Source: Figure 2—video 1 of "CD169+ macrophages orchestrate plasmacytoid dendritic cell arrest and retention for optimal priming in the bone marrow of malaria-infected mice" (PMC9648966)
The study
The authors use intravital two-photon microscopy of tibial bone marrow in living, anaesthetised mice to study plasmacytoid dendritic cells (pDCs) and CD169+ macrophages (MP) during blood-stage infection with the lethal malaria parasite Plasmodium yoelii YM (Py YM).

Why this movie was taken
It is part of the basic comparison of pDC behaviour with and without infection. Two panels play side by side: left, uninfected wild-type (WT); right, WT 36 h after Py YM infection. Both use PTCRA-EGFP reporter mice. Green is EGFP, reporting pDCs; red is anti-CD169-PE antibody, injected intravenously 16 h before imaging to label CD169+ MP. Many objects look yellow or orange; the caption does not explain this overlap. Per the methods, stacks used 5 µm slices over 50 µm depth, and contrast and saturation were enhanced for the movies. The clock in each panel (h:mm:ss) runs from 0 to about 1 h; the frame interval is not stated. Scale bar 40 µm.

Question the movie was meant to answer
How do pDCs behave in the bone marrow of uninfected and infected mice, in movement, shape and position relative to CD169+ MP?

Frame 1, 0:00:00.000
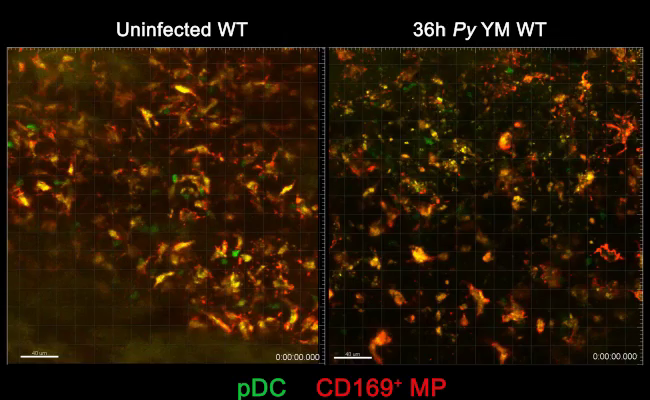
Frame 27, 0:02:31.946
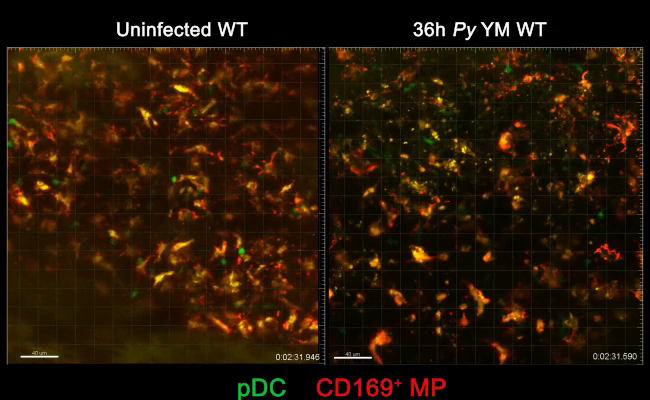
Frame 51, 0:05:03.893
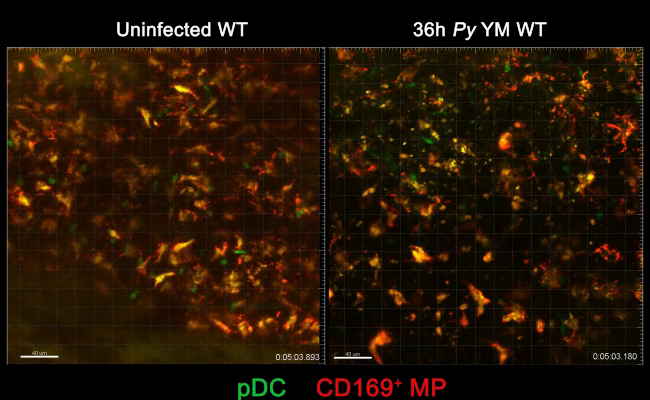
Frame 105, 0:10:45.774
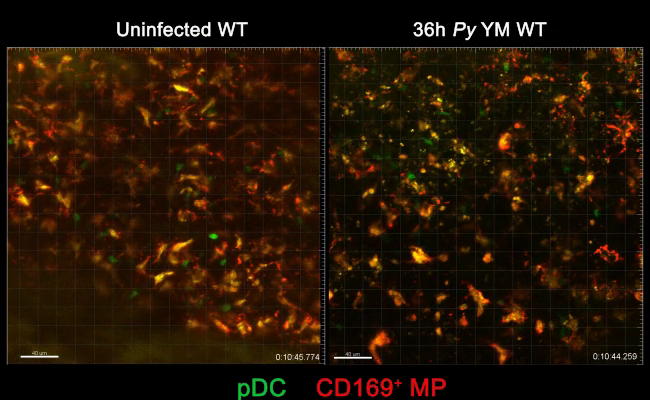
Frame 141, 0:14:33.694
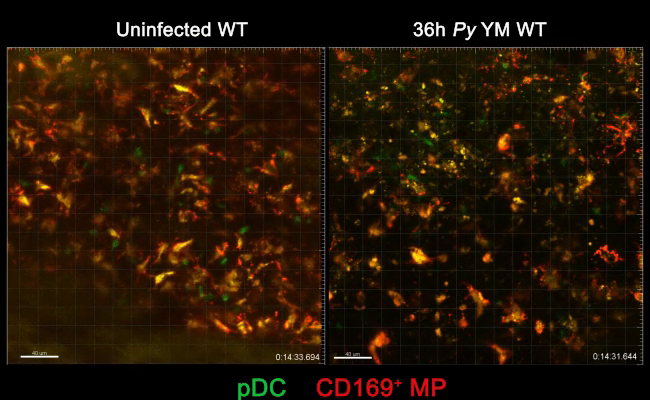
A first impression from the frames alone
One uninfected pDC may hold the same macrophage-bounded site for about 45 min. Seen: a compact EGFP-only body occupies nearly the same place relative to the same CD169-labelled processes at 0, 5, 10, 18, 25, 34, 38 and 43 min, while its bright neighbour leaves and other pDCs pass. The notes treated the early 'dim neighbour' and the later 'pDC inside the cluster' separately. Matching positions suggest one resident cell, or one retention site used by successive cells. Inference: homeostatic marrow may contain a long-arrested pDC subset at macrophages, so arrest in infection could enlarge an existing state. This would weaken duration of arrest as an infection signature.

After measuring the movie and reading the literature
Uninfected immune cell stays put for 47 minutes
In healthy mouse marrow, one plasmacytoid dendritic cell stayed within about 3 µm of the same spot among macrophages for 47 minutes and then faded in place; the paper already plots a few contacts nearly that long in uninfected mice.

Two limits come first. The movie is a depth projection, so stillness is shown only in the plane; and nothing here tests whether macrophages hold the cell. Closeness does not show it: the in-plane gap to CD169 signal is 3–5 µm, and 39% of free pixels in this cluster are that close anyway.

What is seen is one body in one uninfected mouse. Among 14 uninfected tracks of at least 5 min, it is the only one that stayed within 6 µm for 15 min or more (1 of 14). It is present at 153 of 153 time points from the start to 47.1 min. Its drift-corrected position stays inside 3.1 x 3.1 µm, with steps of at most about 1 µm until it fades. The bright neighbour beside it moved 29.9 µm net. The early and late sightings are therefore one object, not a site used in turn.

It behaves like a cell: green without matching red, round, then stretched to about 4.6 x 8 µm, then compact and brighter. It fades in place between about 44 and 47.5 min. Leaving the imaged depth is the leading reading, since the spot broadens and nearby macrophages dim by 15–20%. Against it, equal macrophage dimming earlier left the body bright. Death in place is possible and unproven.

Other uninfected marrow shows shorter stays. In Figure 3—video 1 one WT pDC beside a macrophage holds within 2.6 µm for 22.4 min to the clip end. In Figure 5—video 1, Sting mutant, 2 of 7 re-followed tracks, both dim, hold within about 6 µm for 25.8 min; 5 of 7 do not. Neither clip is long enough to test 47 min.

The nearest known result is the source paper. Its text stresses motility and mean contacts of about 2 versus 16 min, yet Figures 3G and 5F plot 2 uninfected WT chimera contacts near 29 and 41 min, and supplement 3-1A scores about 17–40% of naive WT pDC as arrested. The 2016 study describes transient contacts in uninfected mice. What remains new is one cell's time course.

Duration of a single arrest thus cannot by itself diagnose infection. The paper's difference lies in population distributions, which this cell does not contradict. A separate resident subset, macrophage retention and death in place are all untested. Observation confirmed; interpretation partly supported; low to moderate interest. Raw z-stacks would decide depth and fade.

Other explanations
1) Successive cells at one site: about 0.04. Needs replacement within 18.6 s with a jump of at most about 1 µm; no gap found. 2) Autofluorescent debris or macrophage fragment: about 0.06. Against: green without matching red, changes shape, vanishes; about 96% of GFP+ marrow cells fall in the pDC gate. For: it is small, about 4.5 µm, late on. 3) Slow movement in depth giving false in-plane arrest: about 0.1; cannot be excluded. 4) For the final fade only, a cell at the edge of the stack or a focal shift: about 0.5. For: FWHM widens to about 5.3x5.6 µm as amplitude falls from 129 to 46, and local macrophages lose about 15–20% of green and red and stay lower. Against: at six earlier time points with macrophages equally dim the body stayed at 64 or more, against 15 after the fade. 5) For the fade only, death or EGFP loss in place: about 0.2; about 10 min of rounding and compaction precede it, but no debris or uptake is seen. The rest is undecided. 6) Stay caused by CD169+ macrophages: untested.

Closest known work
PMC9648966 (source, opened): nearest. Same reporter, label and marrow; Figures 3G and 5F plot uninfected contacts up to about 41 min and supplement 3-1A the naive arrested fraction. Left as new: only the time course of one cell in a non-chimeric mouse, slightly longer, with its shape changes and fade. PMC5085251 (Spaulding 2016, opened by search terms; Fig 7 legend read, figure not viewed): same system; hopping and transient macrophage contacts in uninfected mice, arrest and sustained contact in infection; no long uninfected stay in the passages read. PMC11254756 (Nature 2024, opened by search terms): steady-state marrow pDC move at about 4 µm/min and are enriched within 10 µm of megakaryocytes, which are unlabelled here and could be another attraction. PMC11466647 (abstract only): bimodal motility of marrow plasma cells, a different cell type.

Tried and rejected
Successive occupants: no gap at any time point. Drift or a frozen field: the neighbour moved 29.9 µm net. Bleaching for the loss: other green cells stay bright. Global dimming alone for the loss: macrophages fall 15–20%, the body to background; a focal shift with an edge-of-stack cell stays open. Green passing into a neighbouring macrophage: not seen. Closeness to CD169 signal as proof of a retention site: too weak. All Figure 5—video 1 automatic tracks as stationary cells: only 2 of 7 re-followed held within about 6 µm. Automatic infected-panel durations as a comparison: speckles were tracked too, so not used.

